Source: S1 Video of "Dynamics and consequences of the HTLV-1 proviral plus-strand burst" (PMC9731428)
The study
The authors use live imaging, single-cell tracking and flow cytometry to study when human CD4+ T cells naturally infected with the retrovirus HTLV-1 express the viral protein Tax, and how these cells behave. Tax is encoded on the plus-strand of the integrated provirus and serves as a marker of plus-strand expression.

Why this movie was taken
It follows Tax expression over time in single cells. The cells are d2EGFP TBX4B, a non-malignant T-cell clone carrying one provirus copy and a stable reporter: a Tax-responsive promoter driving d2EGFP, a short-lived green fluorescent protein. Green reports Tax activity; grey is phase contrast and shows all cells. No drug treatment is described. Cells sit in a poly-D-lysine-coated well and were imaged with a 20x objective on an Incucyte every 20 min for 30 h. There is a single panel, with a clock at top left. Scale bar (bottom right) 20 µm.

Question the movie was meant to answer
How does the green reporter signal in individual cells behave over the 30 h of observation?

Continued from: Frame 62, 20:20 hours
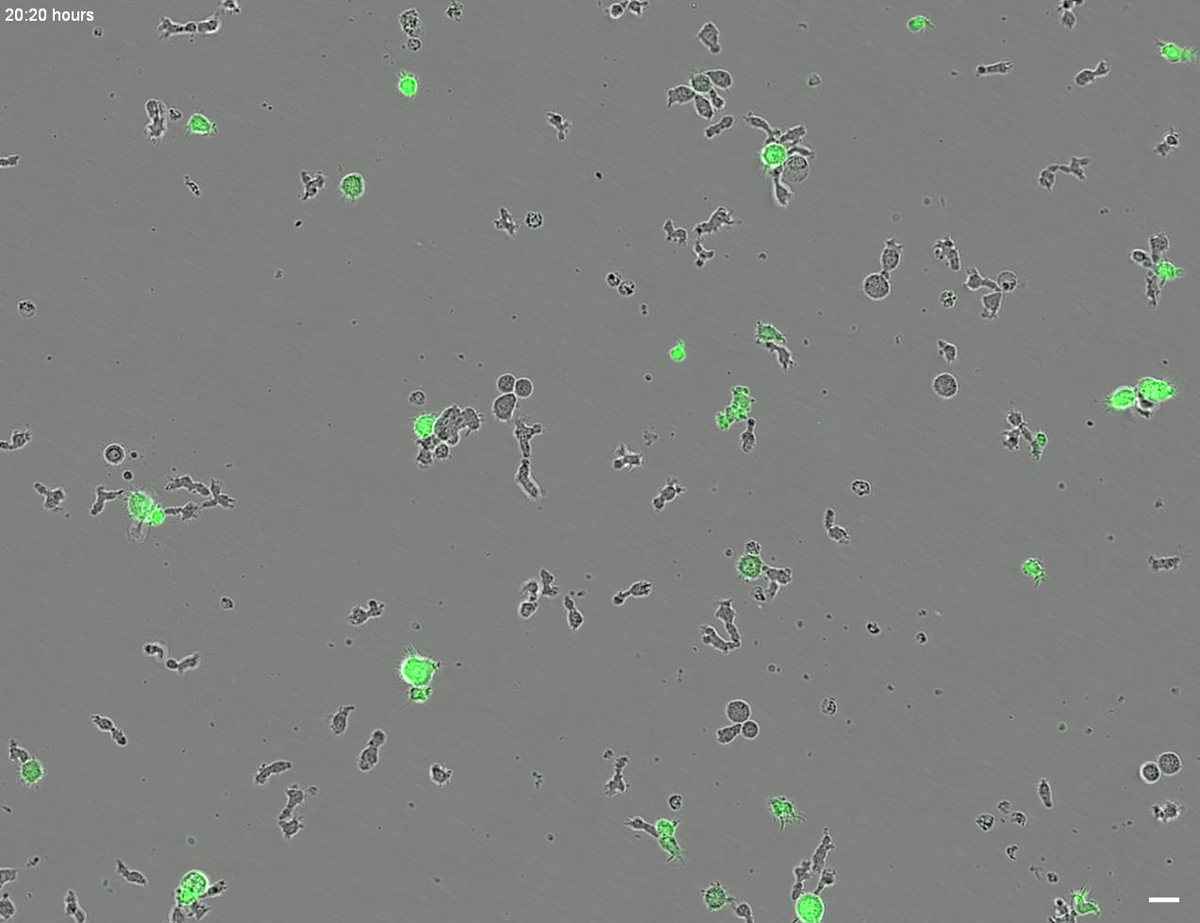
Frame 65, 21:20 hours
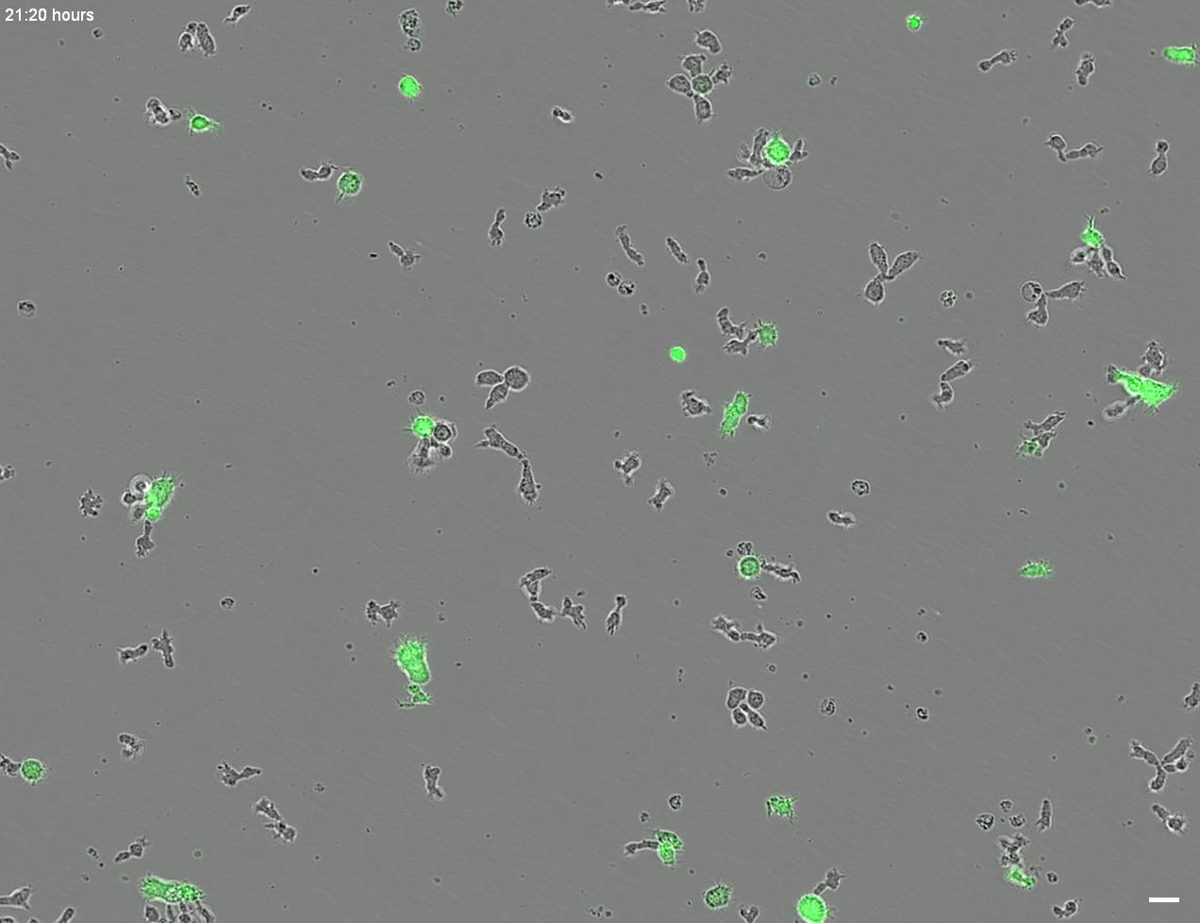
The bright cell that was lobed near the centre probably fails to complete division. It forms two reporter-positive bodies at 20:40 and 21:00, but by 21:20 these have become one continuous, drawn-out body, and their total signal is unchanged. A regressing cleavage furrow fits this best, though close overlap of two daughters is not excluded. The very bright right-edge sisters, separate at 20:40, round up side by side by 21:00 and then spread as one continuous-looking mass; adhesion or overlap is likelier than fusion. Their combined reporter is about a fifth above the mother's, more than two hours after separating, so Tax-driven synthesis is continuing.

Two large, round silent cells on the right also divide, one by 20:40 and the other by 21:00, and neither pair gains detectable reporter. Silence, like a burst, can therefore carry through division.

Expressing cells stay motile: one at the upper right crawls about 70 µm by 20:40 with silent cells still at its side. The almost dark elongated cell near the top starts to regain signal, so its burst had not irreversibly ended. The small bright cell again puts out a spike at 21:00, supporting that it is alive.

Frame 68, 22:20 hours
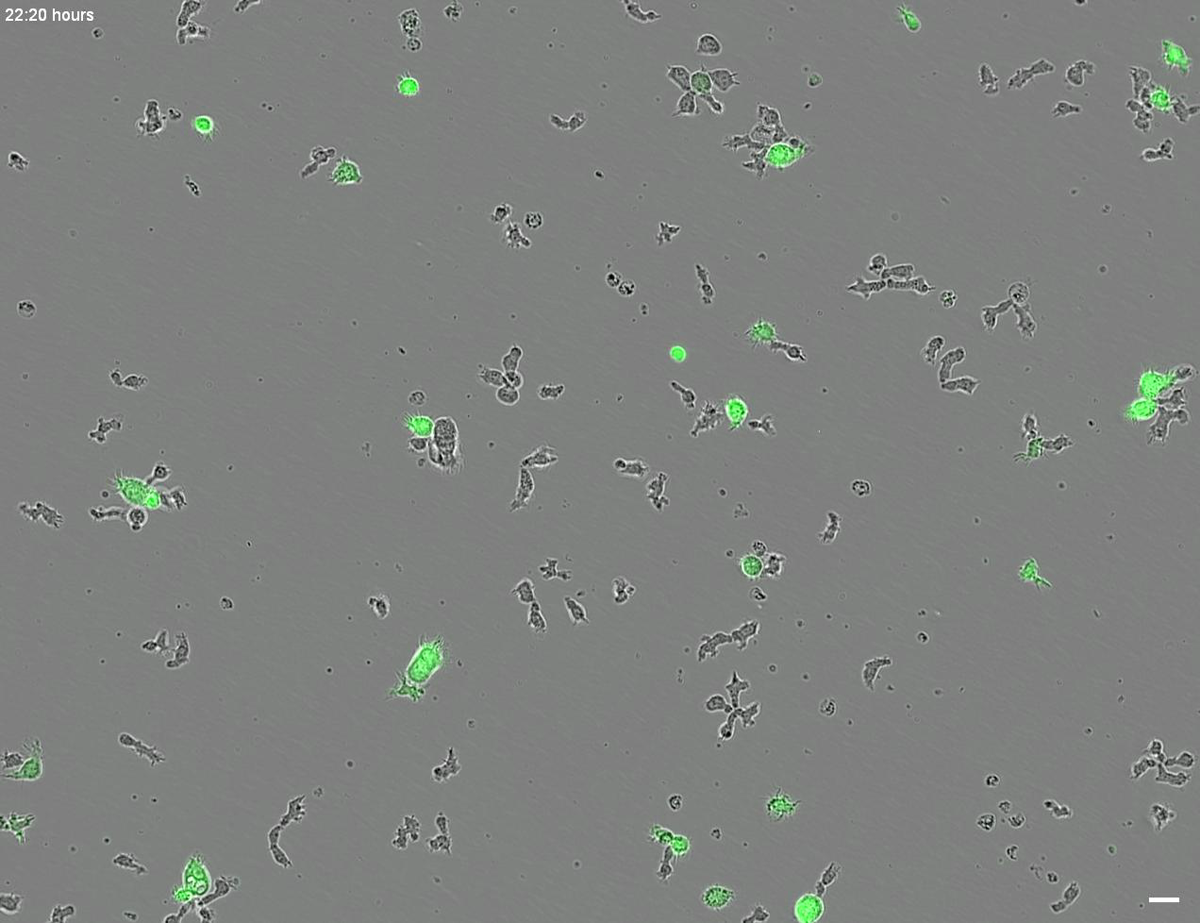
The expressing cell near the centre now behaves as one compact, bright cell, which supports failed cytokinesis rather than a completed division; if so it probably carries two nuclei, which are not visible here. Its reporter is undiminished.

Established bursts otherwise continue. Signal keeps returning in the elongated cell near the top and rises in the spiky cell near the centre, while a small bright cell at the upper left begins to dim slightly. An expressing cell near the lower right is gone by 21:40, far too fast for d2EGFP decay, so it probably crawled out; one appearing at the left edge at 22:20 probably crawled in.

The right-edge sisters resolve into two bright bodies again, favouring adhesion over fusion. More than three hours after separating, their combined signal is still above the mother's, so synthesis continues in at least one and, as both are very bright, probably in both. The paired bodies at the left also separate visibly by 22:00.

The motile expressing cell at the upper right crawls about 100 µm, yet has several silent cells around it at 22:20, some of which travel with it on the way. This fits firm but mobile adhesion. The small bright cell stays in place and is round again.

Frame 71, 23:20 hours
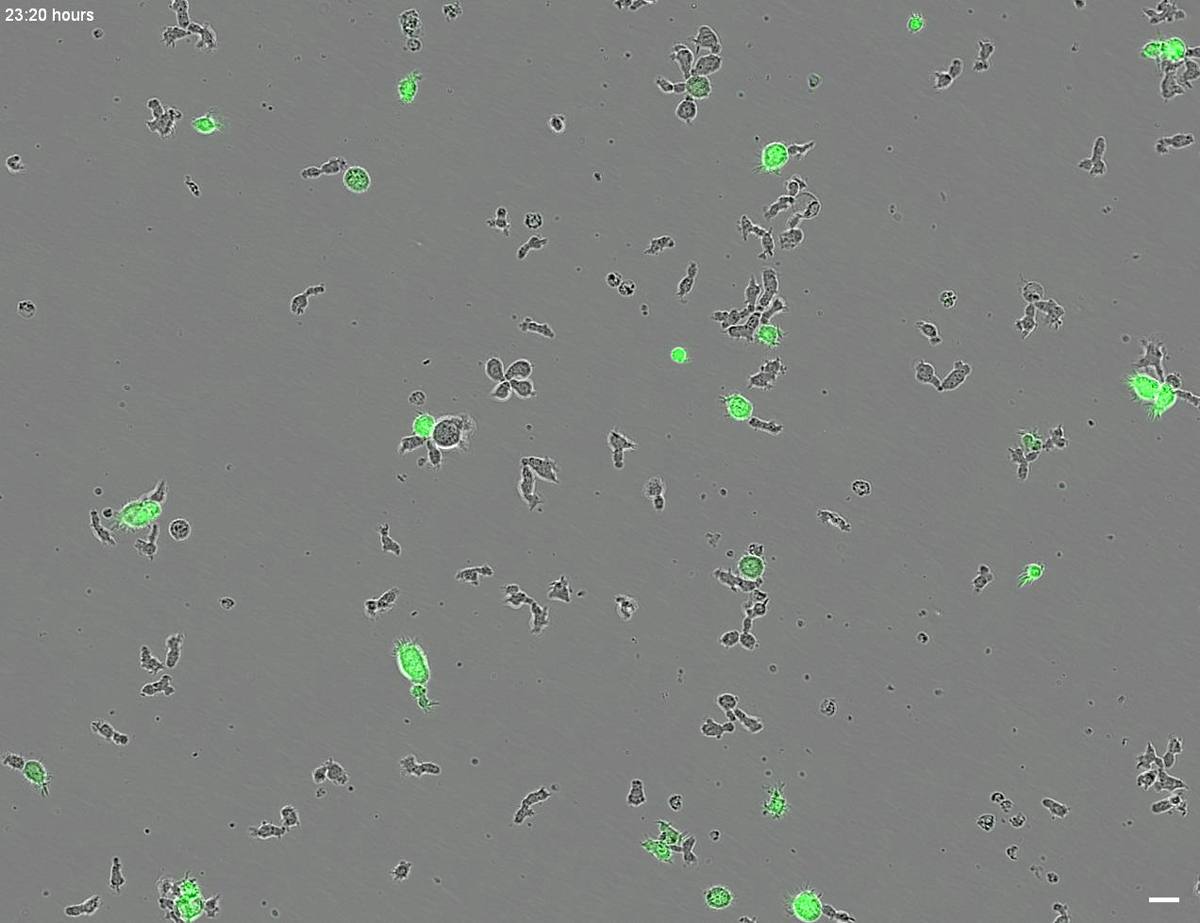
Tax is probably still being made in the right-edge sisters. About four hours after separating, their combined reporter is about a quarter above the mother's, whereas inherited d2EGFP alone should have fallen to roughly a quarter of it; display saturation can only hide part of such a rise. Signal also rises in the spiky cell near the centre and in the elongated cell near the top. No burst clearly ends, and the expressing cell that entered at the left edge crawls down and out by 23:00.

Adhesion is being redistributed. Near the top, the expressing cell with several silent neighbours keeps only one by 23:20. Below it, a spiky expressing cell gains several, probably from a silent rosette that travels there while its members stay joined at one end. Silent cells thus adhere to each other too, so stickiness is not exclusive to Tax-expressing cells. At the upper right, two expressing cells come together alongside silent neighbours.

A moderately expressing cell at the upper left becomes round and smooth by 23:00, and a large silent cell rounds by 23:20. Both may be entering mitosis, but neither has divided.

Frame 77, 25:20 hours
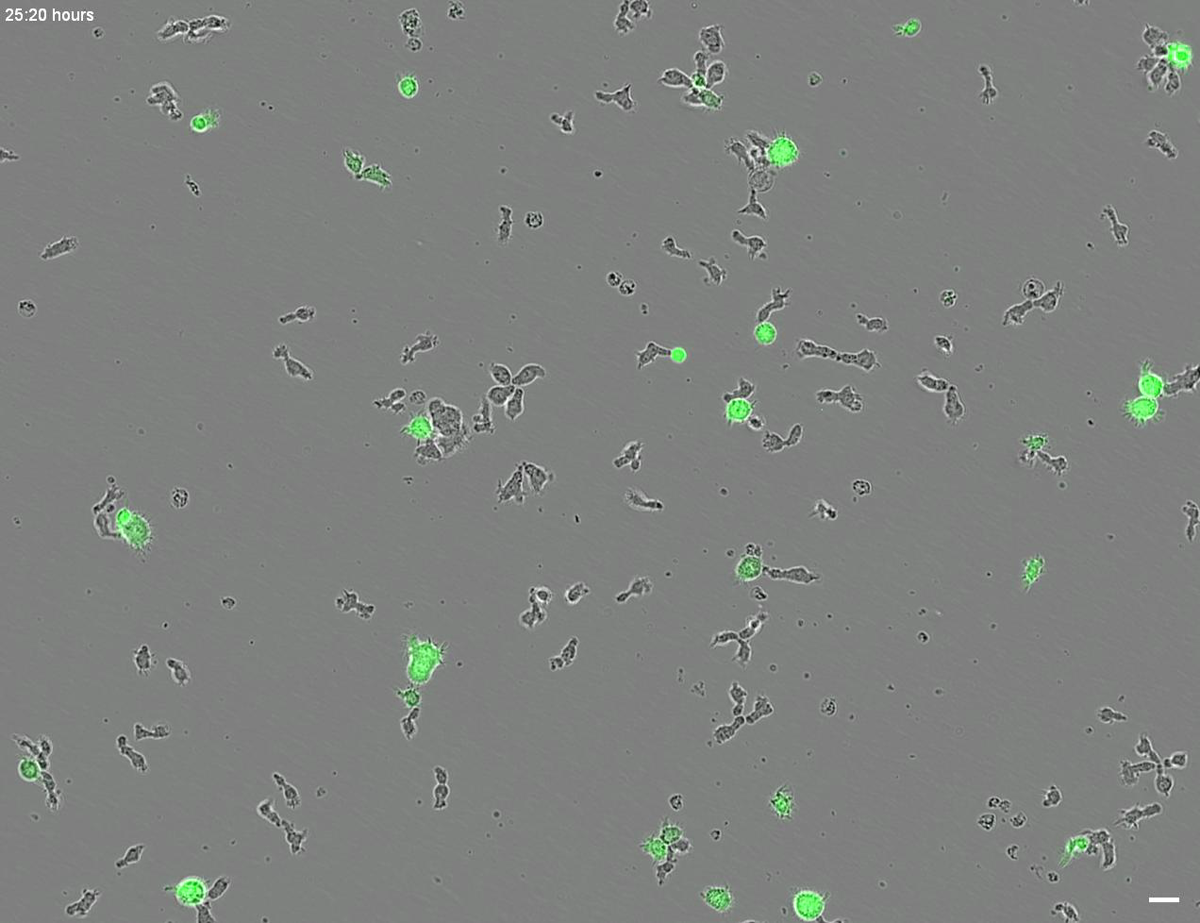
Tax activity outlasts division in the right-edge sisters: six hours after separating, their combined reporter is about a third above the mother's, though three half-lives should have left inherited d2EGFP at about an eighth. Inheritance alone cannot explain that.

Two more expressing cells divide. The moderately expressing cell that rounded up at the upper left is two reporter-positive bodies by 23:40, still joined side by side at 25:20. Near the top, the elongated cell that had almost gone dark is large and round at 23:40 and two reporter-positive cells at 24:00, ringed by silent cells. Its signal began returning before mitosis and keeps rising in the daughters, so the burst re-strengthened rather than being shared out. The large silent cell that rounded beside an expressing one is now within a clump, so its outcome is unresolved.

In contrast, the small bright cell at the upper left dims steadily, losing about a fifth of its signal in two hours, so its Tax output is probably declining. The expressing cell new at the lower right is seen near the bottom edge at 24:40, then crawls over 100 µm in 40 min with silent neighbours at its side, so it migrated in. Contacts still turn over: the upper spiky expressing cell gains several silent partners while the one below is left with one.

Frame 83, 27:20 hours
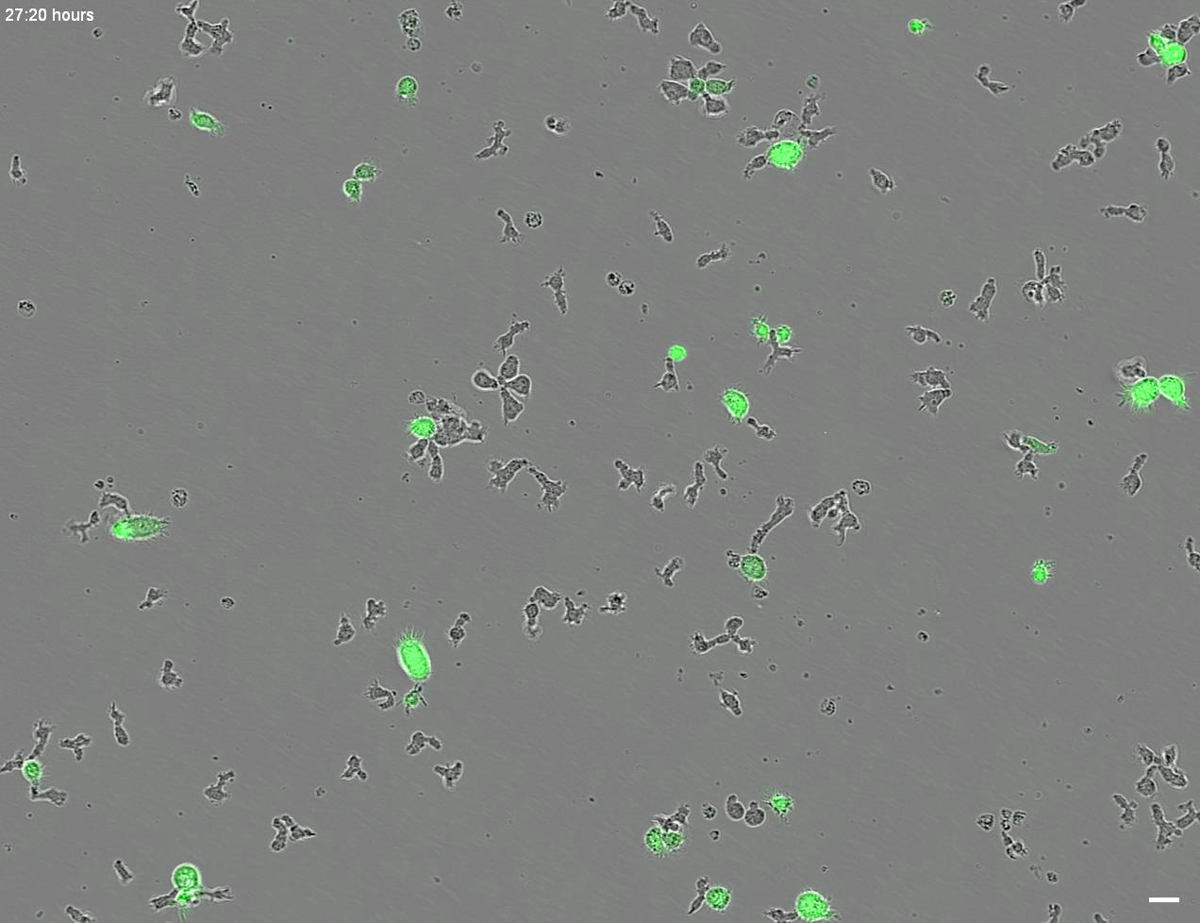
Another Tax-expressing cell divides while its burst strengthens. The round, bright cell above the centre, the same spiky cell that was almost dark at 10:00, loses its round form and looks two-lobed by 25:40, draws out by 26:20, and at 27:20 is two small, spiky cells of similar brightness, both touching a silent cell. Their combined signal is slightly above the mother's, so synthesis is probably continuing as well as inheritance.

The right-edge sisters give stronger evidence. Eight hours after separating, roughly four half-lives, their combined signal is higher still, so Tax-driven reporter is still being made. The upper-left sisters also both retain reporter and remain in contact.

One burst is clearly weakening: the small bright cell at the upper left has lost about half its peak signal, although it keeps changing shape and so looks alive. I see no new switch-on. The expressing cell at the lower right is gone by 25:40, too abruptly for reporter decay, so this fast-moving cell probably left the field. The small bright cell near the centre shows short spikes at 27:00 with a silent neighbour attached, and its signal is about double that at the start, so it is probably alive.

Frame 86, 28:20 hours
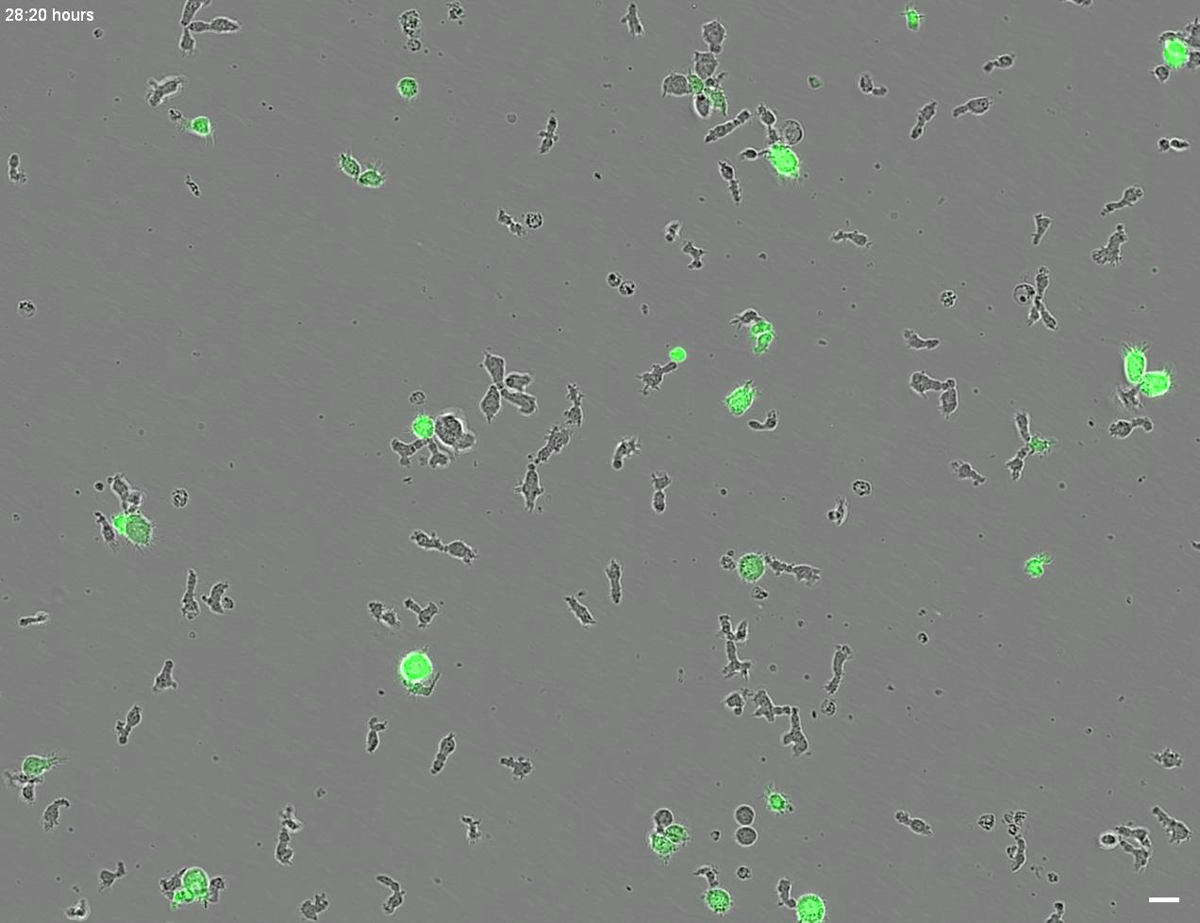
Tax-expressing cells keep cycling and moving while most bursts continue. The large bright cell left of and below centre, elongated and spiky at 27:20, shortens gradually and is round and fairly smooth by 28:20. It is probably entering mitosis, but no division is visible yet. A silent cell in the clump beside an expressing cell left of centre also becomes large and round, so either reporter state may be preparing to divide.

The right-edge sisters' combined signal remains well above the mother's nine hours after separating, extending the case for renewed Tax-driven synthesis. The newer sisters above centre and those at the upper left also stay bright and in contact, while the small bright cell at the upper left stays at about half its peak. I see no new switch-on.

Adhesion holds while shapes change: a moderately expressing cell on the right goes from stretched to compact and spiky with two silent partners still joined to it. A silent rosette left of centre likewise stays joined, confirming that such stickiness does not require detectable Tax.

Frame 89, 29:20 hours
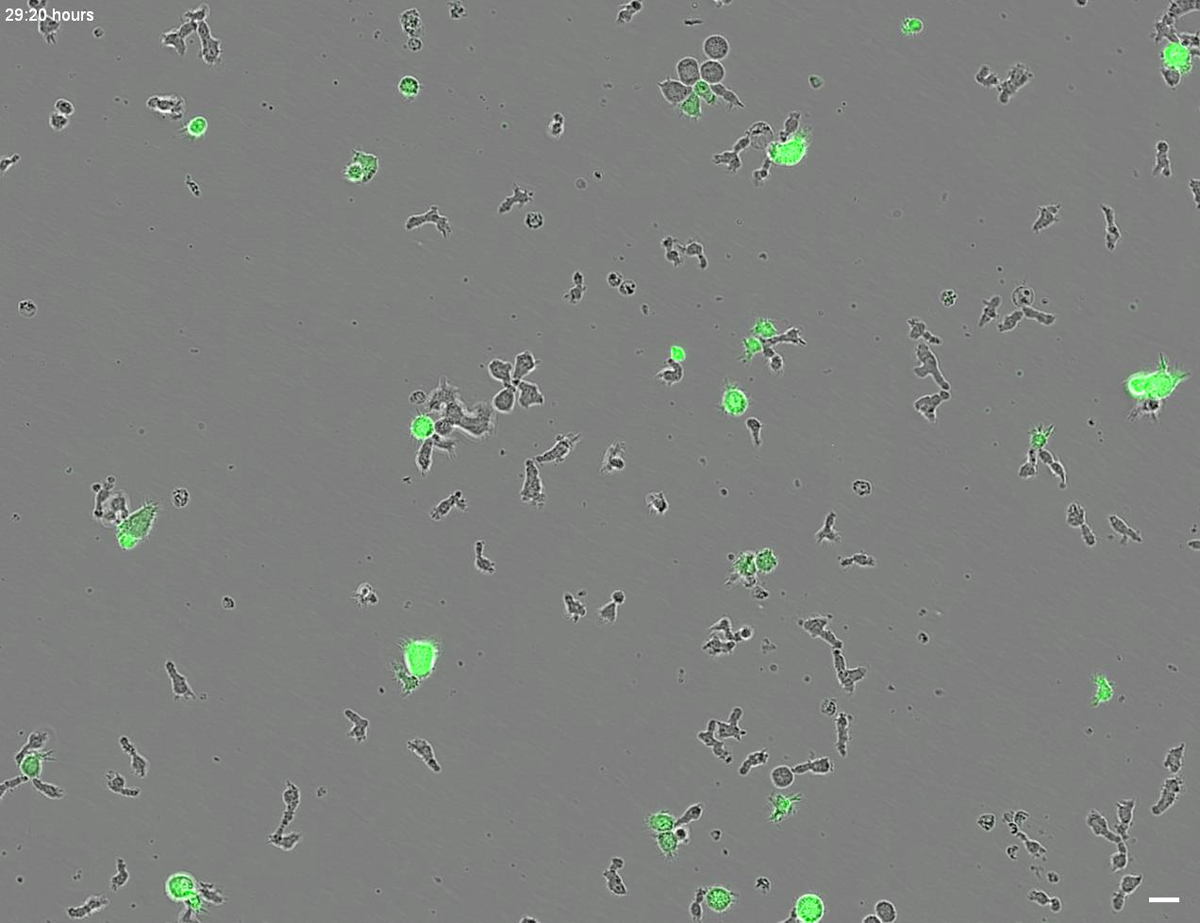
Another Tax-expressing cell divides mid-burst. The moderately bright cell right of and below centre, round at 28:20, is two reporter-positive cells by 28:40, which become spiky and remain side by side. Their total signal matches the mother's; this soon, inheritance could explain it. The right-edge sisters argue for more: ten hours after separating, about five d2EGFP half-lives, their combined signal is about half as high again as the mother's, so Tax is still being made; both are very bright at 29:00 before overlapping again.

I expected mitosis in the large bright cell left of and below centre, but it instead elongates by 28:40, rounds again and then regains a ragged edge, so that rounding was probably a reversible shape change. The large silent cell in the clump likewise stretches and spreads without a clear division. Near the top, silent cells attached to expressing ones become round and smooth, possibly entering mitosis.

An expressing cell on the right crawls about 90 µm between 28:40 and 29:20. The small bright cell at the upper left continues to dim, now to about 40% of its peak. No other expressing cell clearly switches off, so most established bursts outlast this observation window.

